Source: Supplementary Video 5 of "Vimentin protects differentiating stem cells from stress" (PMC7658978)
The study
The authors delete the intermediate filament gene Vimentin from mouse R1 embryonic stem cells with CRISPR/Cas9, and examine growth, differentiation, stress responses and the handling of misfolded proteins.

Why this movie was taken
It is a live recording of vimentin knockout cells. According to the legend, they were infected with lentivirus to express VHL-GFP (green), a model misfolded protein that can form aggregates, and an anti-vimentin chromobody tagged with RFP. Only green is evident in the first and last frames; no red signal, nuclear marker, label, clock or scale bar is seen there. No stress treatment is stated. It is a single panel, with frames stated to be 10 min apart; the file has 66 frames, about 65 distinct. The scale is not given. The match rests on the caption number and file order; the frames carry no label to confirm it, and the legend does not say whether the cells were differentiating.

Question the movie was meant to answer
In cells without vimentin, where is VHL-GFP over time, and how is it distributed if a cell divides?

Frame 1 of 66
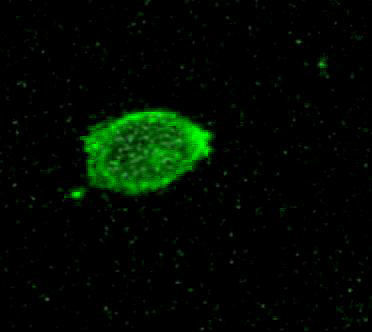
This mouse embryonic stem cell lacks vimentin and carries VHL-GFP, a protein that folds properly only with its elongin B/C partners and chaperones such as Hsp70 and TRiC (PMC4509718). In other work, unassembled VHL is degraded, and surplus can collect in inclusions. In many mammalian cells misfolded protein gathers near the centrosome inside a vimentin cage (PMC5331209), and at division the deposit can pass mainly to one daughter (PMC1750924). The movie probes what happens to VHL-GFP without that cage: whether it stays dispersed or gathers, and how it is shared if the cell divides.

The cell is probably in interphase, since VHL-GFP surrounds a large central region that is about a quarter dimmer, and a faint pale speckle fills that region. The speckle probably marks the nucleus: the companion knockout movie with another misfolded protein lists H2B-iRFP shown in white, although this movie's legend does not. VHL-GFP is strongest at one pole, where it forms a broad patch rather than a compact, sharply bounded focus. That patch could be thicker cytoplasm or loosely accumulated protein; GFP intensity alone cannot tell folded from misfolded VHL. The small bright body just outside the cell may be a shed fragment or the tip of a thin process. No chromobody signal is evident, so this frame gives no independent check on vimentin loss.

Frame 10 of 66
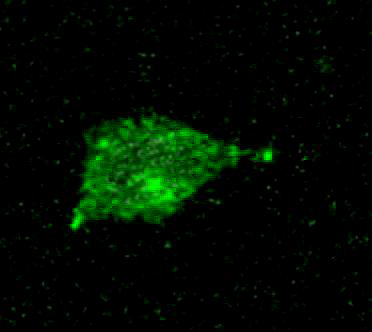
Over about 90 minutes the cell spreads and becomes polarised, and VHL-GFP goes from being strongest at the periphery to being strongest in a region near the cell centre. The bright polar patch fades as the cell changes shape, so it was probably thick cytoplasm or loosely held protein. A brighter focus appears within the first 20 minutes over or beside the presumed nucleus and stays recognisable, though its outline varies and it ends toward one flank. It could be an early aggresome-like deposit, which in other cells forms when dynein carries misfolded protein to the centrosome; thicker perinuclear cytoplasm would look similar. If it is a deposit, gathering did not need vimentin, but much VHL-GFP remains dispersed.

The body outside the cell now looks more like a process tip than a shed fragment, since a continuous extension soon joins it. A second process grows later from the opposite end, probably by actin-driven protrusion and adhesion. The cell has not divided.

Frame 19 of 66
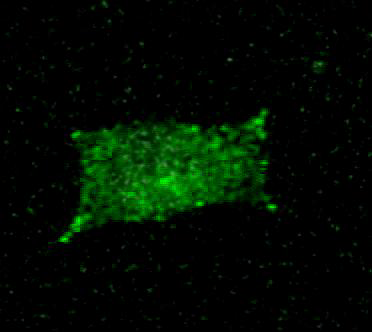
The cell keeps spreading and changes from a two-ended shape to one anchored at four corners. A new process appears at the blunt end about 50 minutes in. Later the tapered end widens, and in the last 20 minutes it forks and then opens into a broad margin with a corner at each side. The inward-curving edges between some corners suggest contractile actin pulling between adhesion sites, though neither is labelled. The nucleus hardly shifts, so this is spreading in place rather than migration, and it evidently does not require vimentin.

VHL-GFP stays mostly dispersed and extends into the newly widened margin. It is now nearly as bright over the nucleus as around it, probably because the cell has flattened and cytoplasm above and below contributes, although some entry into the nucleus is possible. The brighter region persists at one edge of the pale-marked nucleus while the margin is rebuilt, which fits material held near the centrosome slightly better than a passing fold of cytoplasm. However, its outline keeps changing, and it neither grows steadily nor tightens into a sharp inclusion. By the end it stands out slightly less. A mature aggresome is therefore not evident, and the cell has not rounded up or divided.

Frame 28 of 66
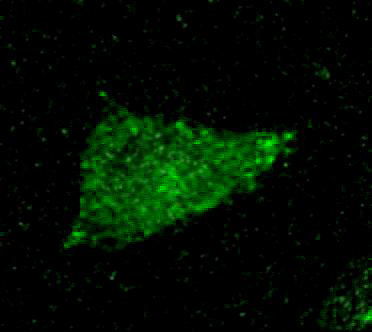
The cell gives up one of its anchored corners and redistributes its spread area without travelling far. Within about 20 minutes the lower corner of the recently opened margin withdraws, and that end narrows again to a single tip. Meanwhile the opposite side broadens and its upper corner sends out a thin process, leaving a wedge-shaped cell. Probably adhesions at the lost corner released and actomyosin drew the edge in, while new protrusion held elsewhere. The nucleus stays almost where it was, so the cell is remodelling its anchors rather than migrating.

VHL-GFP remains dispersed into every corner. The central brighter region sharpens and blurs over these 90 minutes, ending weaker and without a clear boundary. This favours a loose, changeable pool or thicker perinuclear cytoplasm over a maturing aggresome, though a small deposit drifting in focus is possible. The cell shows no mitotic rounding.

A second VHL-GFP-positive cell arrives at the field edge in the last 20 minutes, too incompletely visible to judge its bright patch.

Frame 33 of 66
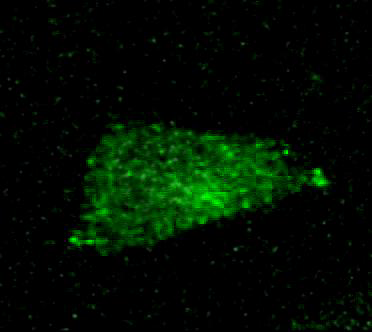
The cell renews its narrow end with a thin, probing process and gives up a weaker one on the opposite side. Within 10 minutes a VHL-GFP-positive spot appears beyond the old tip, and by 20 minutes a fine strand joins it to the cell, so the spot is probably the swollen end of a process whose shaft was too thin to see. The end then holds its place, briefly forked, while the margin behind it becomes blunter. This fits a filopodium or retraction-fibre-like extension anchored by adhesion. The thin process at the opposite upper corner shrinks back unevenly and is gone by the end, while the lower one persists.

VHL-GFP stays dispersed. The brighter region tightens at 20 minutes, blurs, then brightens again nearer the lower flank and narrow end, so it still behaves like a loose pool or shifting thickness, not a stable inclusion. The bright process end is probably cytoplasm, not aggregate.

The cell has not rounded up, and the neighbour largely leaves the field.

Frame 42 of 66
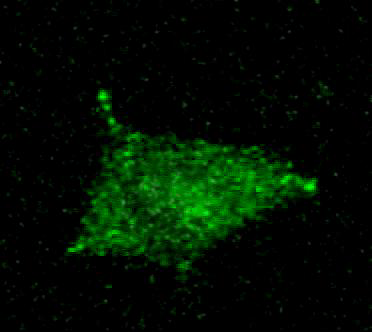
The cell rebuilds an anchor at the corner where it gave one up, and later pushes out its long lower flank. One recorded frame here is a repeat, so the interval probably spans about 80 minutes. The upper process reappears by about 50 minutes as a short stalk with a swollen VHL-GFP-positive end, and becomes a longer, beaded strand over the next 10 to 30. This is probably actin-driven protrusion filled with cytoplasm. The narrow tip and lower corner hold throughout, so the cell reshapes with little travel.

A slender VHL-GFP-positive body appears faintly beyond the lower flank within 10 minutes, brightens and comes closer by 30, and is gone by 40. Its tail points back toward where the neighbour lies, so it may be that cell's process, though a drifting fragment is possible. The flank bulges on that side by about 70 minutes; no contact is seen.

The brighter VHL-GFP region spreads to the flank, breaks into streaks, regathers by about 50 minutes and softens again, which further weakens the case for a mature aggresome. There is still no division.

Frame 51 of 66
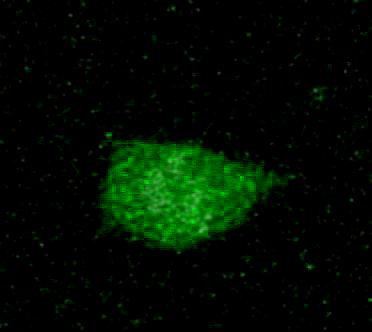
After about 80 minutes of holding its spread shape, the cell enters mitosis: it contracts abruptly while its chromatin condenses. All margins draw in within the last 10 minutes, cutting the spread area by about a third and leaving a compact body with a tapered end and faint remnants near the former corners that resemble retraction fibres. In other cells, cortical actomyosin and hydrostatic pressure round the cell at mitotic entry (PMC4696517).

In the same 10 minutes the pale signal, until now a faint speckle over the nucleus, brightens about threefold and gathers into an open, curved array of clumps. This is how condensed chromosomes look in prometaphase, so the signal probably is the chromatin label and this is not merely stress-induced detachment.

VHL-GFP brightens by roughly 15% on average and becomes more even, probably because the cell is thicker rather than because it suddenly makes more protein; its summed signal does not rise. It fills the space around and between the chromosomes, which fits nuclear envelope breakdown, although exclusion from the nucleus was already hard to see in the flat cell. The loose central pool persists until the contraction, then no compact inclusion is evident.

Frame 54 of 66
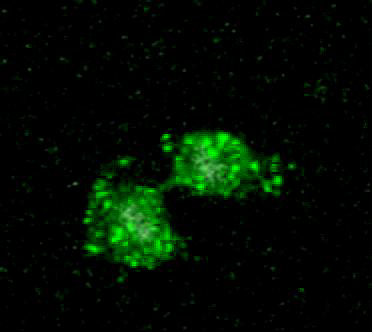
The cell carries through the mitosis it entered, and within 30 minutes it divides into two daughters still joined by a thin bridge. The pale chromatin signal forms a plate across the fully rounded cell by 10 minutes (metaphase), two separate arcs by 20 (anaphase), and one compact mass in each daughter at 30. In the last 10 minutes a furrow, presumably driven by an actomyosin ring, narrows the cell to the bridge; abscission is not seen. In several other cell types vimentin joins the mitotic cortex (PMC6744490), yet it is evidently not required to get this far.

VHL-GFP becomes smoother in metaphase and anaphase than at any earlier time, and the loose pool is gone, so no single large deposit is seen passing to one daughter. The summed signal falls to about half in the round cell and recovers afterwards, so part of the cell probably lies outside the imaged depth, where a deposit could be missed. The daughters start with nearly equal VHL-GFP.

Both then show many bright VHL-GFP-positive spots, mostly around their edges and some apparently outside the main body. Cortical blebs or small re-spreading protrusions filled with cytoplasm are likelier than sudden aggregation, but small aggregates or early cell damage remain possible.

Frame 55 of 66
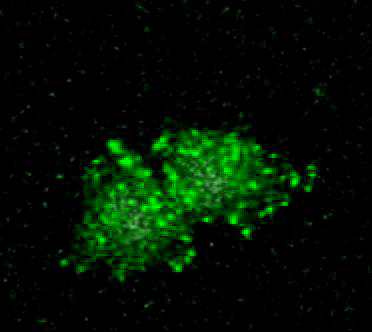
The two daughters flatten and spread back out within 10 minutes, as cells usually do on leaving mitosis when cortical tension falls and adhesions re-form. Both widen, their facing sides come together, and the bridge can no longer be picked out between them. It is probably hidden in the contact rather than cut: in naive mouse embryonic stem cells tubulin bridges last about 8 hours, against about 1.5 in HeLa cells, and become shorter-lived as the cells leave naive pluripotency (PMC7594744). The state of this cell is not known. The pale masses, one per daughter, become broader and fainter, which fits chromatin decondensing into new nuclei.

The daughters share VHL-GFP in roughly equal amounts, with no dominant inclusion in either. Many bright spots remain, now both along the ragged advancing margins and across the cell bodies. Those at the edges move outward with the margin, which supports cytoplasm-filled blebs or small protrusions. The inner spots could be blebs on the upper surface, but small dispersed aggregates remain possible. The organised re-spreading makes early cell damage less likely.

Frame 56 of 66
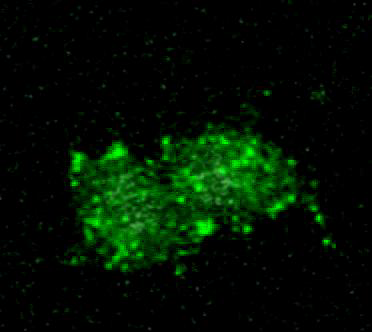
The daughters keep re-forming their interphase shape: each spreads slightly further, while their facing sides stay in broad contact. VHL-GFP gathers into larger patches at a few margin corners, probably ruffles or thickened protrusions where actin-driven spreading is strongest. A row of VHL-GFP-positive spots now extends outward from the far end of the right daughter, resembling the earlier beaded process, though cytoplasm caught along retraction fibres is also possible.

Across the left daughter's middle, VHL-GFP becomes smoother and the bright inner spots fewer within 10 minutes; the right daughter keeps about as many. The quick loss on the left fits surface blebs flattening better than stable aggregates, although spots remain in both cells. One larger bright patch appears at the lower margin near the contact; a ruffle is likelier than a sudden inclusion, but only persistence could tell.

The pale chromatin signal spreads more widely and faintly in both daughters, consistent with continuing decondensation. VHL-GFP remains present throughout both daughters, and abscission still cannot be judged.

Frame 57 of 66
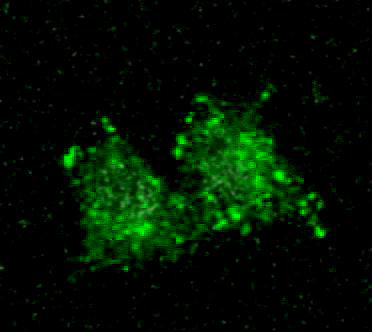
The daughters begin to pull apart within 10 minutes. A deep cleft opens between them from the upper side, while the right daughter extends upward and sends new VHL-GFP-positive points from its upper corners. Each cell is probably spreading with its own actin-driven protrusions and adhesions, drawing on the shared contact. Dim VHL-GFP still spans the lower part, so overlapping margins or a hidden bridge may connect them; abscission remains unproven.

The large patch at the lower margin near the contact is no longer in place, which favours a ruffle, though it could have shifted into one of the patches nearby. The left daughter now has a brighter VHL-GFP region just below its pale mass. This could be a perinuclear pool re-forming or thicker cytoplasm, and it needs to persist before it can be called a deposit. The beaded row beyond the right daughter draws in slightly and clusters, as a retracting process would. VHL-GFP remains shared between both cells.

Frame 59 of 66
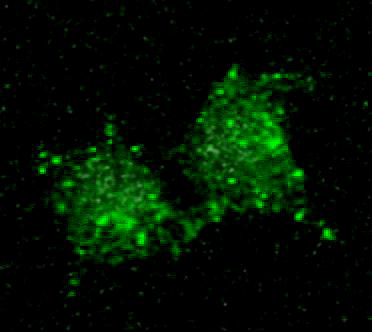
The daughters pull further apart over these 20 minutes, and their shared contact thins from a broad zone to a ragged VHL-GFP-positive band along the lower side. The right daughter moves up and away and puts out a long thin process from its upper outer corner in the last 10 minutes, while the left adds small beaded extensions at its outer corners. Probably each is pulling on its own new adhesions. The remaining band could be touching margins or conceal the intercellular bridge, so abscission is still unproven.

The brighter VHL-GFP region beside the left daughter's pale mass has persisted and broadened, and the right daughter keeps one on the side away from its sister. Each therefore probably has a loose perinuclear pool, though thicker cytoplasm remains possible; neither forms a single compact inclusion. A few discrete inner spots remain and cannot be followed reliably.

The beaded row beyond the right daughter becomes a continuous strand, then spots again, with its tip held in place: an anchored process or retraction fibre, not the retracting process I suggested.

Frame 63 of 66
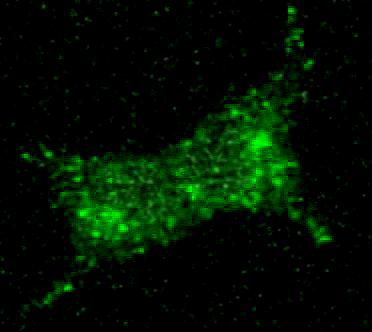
The daughters reverse their separation and rejoin along a broad contact, while each still reaches outward. The left daughter spreads toward its sister within 10 minutes, the cleft fills over the next 20 to 30, and the pair ends as one continuous, four-cornered sheet. The nuclei do not follow at once: they stay far apart for about 30 minutes while the margins knit together, and approach only in the last 10. Spreading and renewed adhesion at the edges therefore seem to come first. In other work, mouse embryonic stem cells adhere strongly through E-cadherin, which probably helps; a persisting bridge could also have kept the sisters close. Abscission is now hidden by the contact.

At the free ends, the right daughter's upper process swings upward and lengthens, and the left daughter's lower one extends mainly in the last 20 minutes, both beaded with VHL-GFP-positive cytoplasm.

Each daughter retains a brighter VHL-GFP pool beside its pale-marked nucleus, on the side away from the contact. The right one tightens over the last 20 minutes, which could be early deposit formation near a centrosome or thicker cytoplasm. Neither daughter monopolises VHL-GFP.

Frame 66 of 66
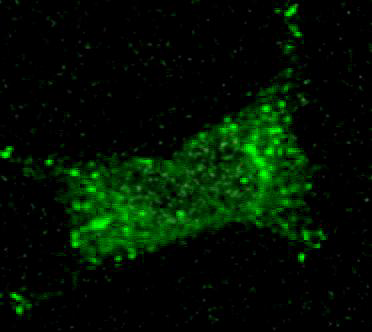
The daughters stay joined as one sheet and keep stretching outward, while their nuclei move toward the shared contact. The distance between the nuclei falls by about a quarter to a third over these 30 minutes, leaving them almost side by side. The left daughter's two processes reach further in steps, their shafts thinning until mainly the VHL-GFP-positive tips show. The right daughter's upper process holds its place, and its lower one forks. Adhesion at these tips probably balances the pull of the shared contact, which still hides any bridge; cytoskeletal forces may meanwhile shift each nucleus off centre.

The right daughter's VHL-GFP pool broadens by 10 minutes, then becomes an elongated, curved band along the outer side of its nucleus. The left pool also shifts and breaks up, ending as a small streak on its outer side. This weakens the case for early deposit formation and favours loose perinuclear protein or cytoplasm that is thicker on the side the nucleus has left. VHL-GFP is dimmer over the right nucleus, as expected once a nucleus has re-formed.

Thus in this cell VHL-GFP remained mostly dispersed and passed to both daughters, without a stable inclusion that one could inherit. Without a dividing vimentin-containing cell here, that cannot be attributed to vimentin loss.

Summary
VHL needs elongin partners to fold; in other work, surplus VHL is held by chaperones, degraded, or deposited near the centrosome, often within a vimentin cage. Here, a vimentin-knockout cell keeps VHL-GFP mostly dispersed while it changes shape and divides. From 0 to about 8 h the cell more than doubles its spread area and repeatedly gains and loses anchored corners with little net travel, probably through actin protrusion, adhesion turnover and contraction. Its summed VHL-GFP rises by about three quarters without condensing. A brighter VHL-GFP region appears at the edge of the nucleus within 20 minutes, but its outline keeps changing. The nucleus can be followed by a weak pale signal, probably H2B-iRFP. One frame is recorded twice, so the times here after about 5.5 h are 10 min shorter than the frame count gives. The cell rounds abruptly between about 8 h 00 and 8 h 10 as its chromosomes condense; they form a plate at 8 h 20 and two masses at 8 h 30. Two daughters joined by a thin bridge are present at 8 h 40. They re-spread with many VHL-GFP spots, partly separate from about 9 h 10, and rejoin by 10 h 10. At about 10 h 40 they form one sheet with long processes and their nuclei close together. Abscission was never seen; in naive mouse embryonic stem cells bridges last about 8 h (PMC7594744).

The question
The movie answers partly. Before division, VHL-GFP fills the cytoplasm, with a loose, shifting brighter region and no stable, compact inclusion (frames 1, 28). It is smoothest in metaphase and anaphase (frames 52–53), and the daughters receive nearly equal amounts (51:49 and 48:52 of the signal in frames 54 and 55). Afterwards each has a brighter pool beside its nucleus and scattered spots (frames 57, 66), but neither holds a single dominant deposit. The legend calls this symmetrical inheritance of aggregates; what can be seen is symmetrical sharing of mostly dispersed protein. In the companion knockout movie with synphilin, by contrast, compact spots stay sharp through metaphase and go to both daughters. Because no stable deposit was present here beforehand, and part of the rounded cell probably lay outside the imaged depth, this movie cannot show how an aggregate would be inherited. Nor can one cell show that vimentin loss caused the pattern. The companion wild-type cell with VHL-GFP, which was arsenite-stressed, also shows mostly diffuse VHL-GFP with a broad brighter zone beside the nucleus near the vimentin; it ends by collapsing and is not a matched dividing control.

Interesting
First, VHL-GFP becomes markedly spotty as the daughters form (frame 54). Clear spots number about 20–38 in the spread mother cell, about 9 in metaphase and anaphase, and 40–60 afterwards, and they persist for two hours. Many are probably blebs or cytoplasm-filled protrusions, but their persistence leaves room for small aggregates; my confidence is low. Imaging a membrane marker, inert GFP and an aggregate marker at shorter intervals would separate these, and FRAP would test mobility.

Second, the daughters open a cleft and then rejoin within about an hour (frames 57–63), with the margins knitting together before the nuclei approach. Renewed E-cadherin adhesion or a persistent bridge could explain this. The rejoining is clear, its cause is not. Labelling E-cadherin and midbodies, then blocking E-cadherin or cutting the bridge, would test it.

Third, the nuclei shift toward the shared contact, nearly halving their separation between frames 61 and 66, while each daughter's brighter VHL-GFP pool stays on the outer side and becomes a band or streak. Centrosome position or thicker cytoplasm on the side the nucleus leaves could explain this; the nuclear shift is clear, the cause uncertain. A centrosome marker, a volume dye and three-dimensional imaging in knockout and wild-type cells could distinguish them.

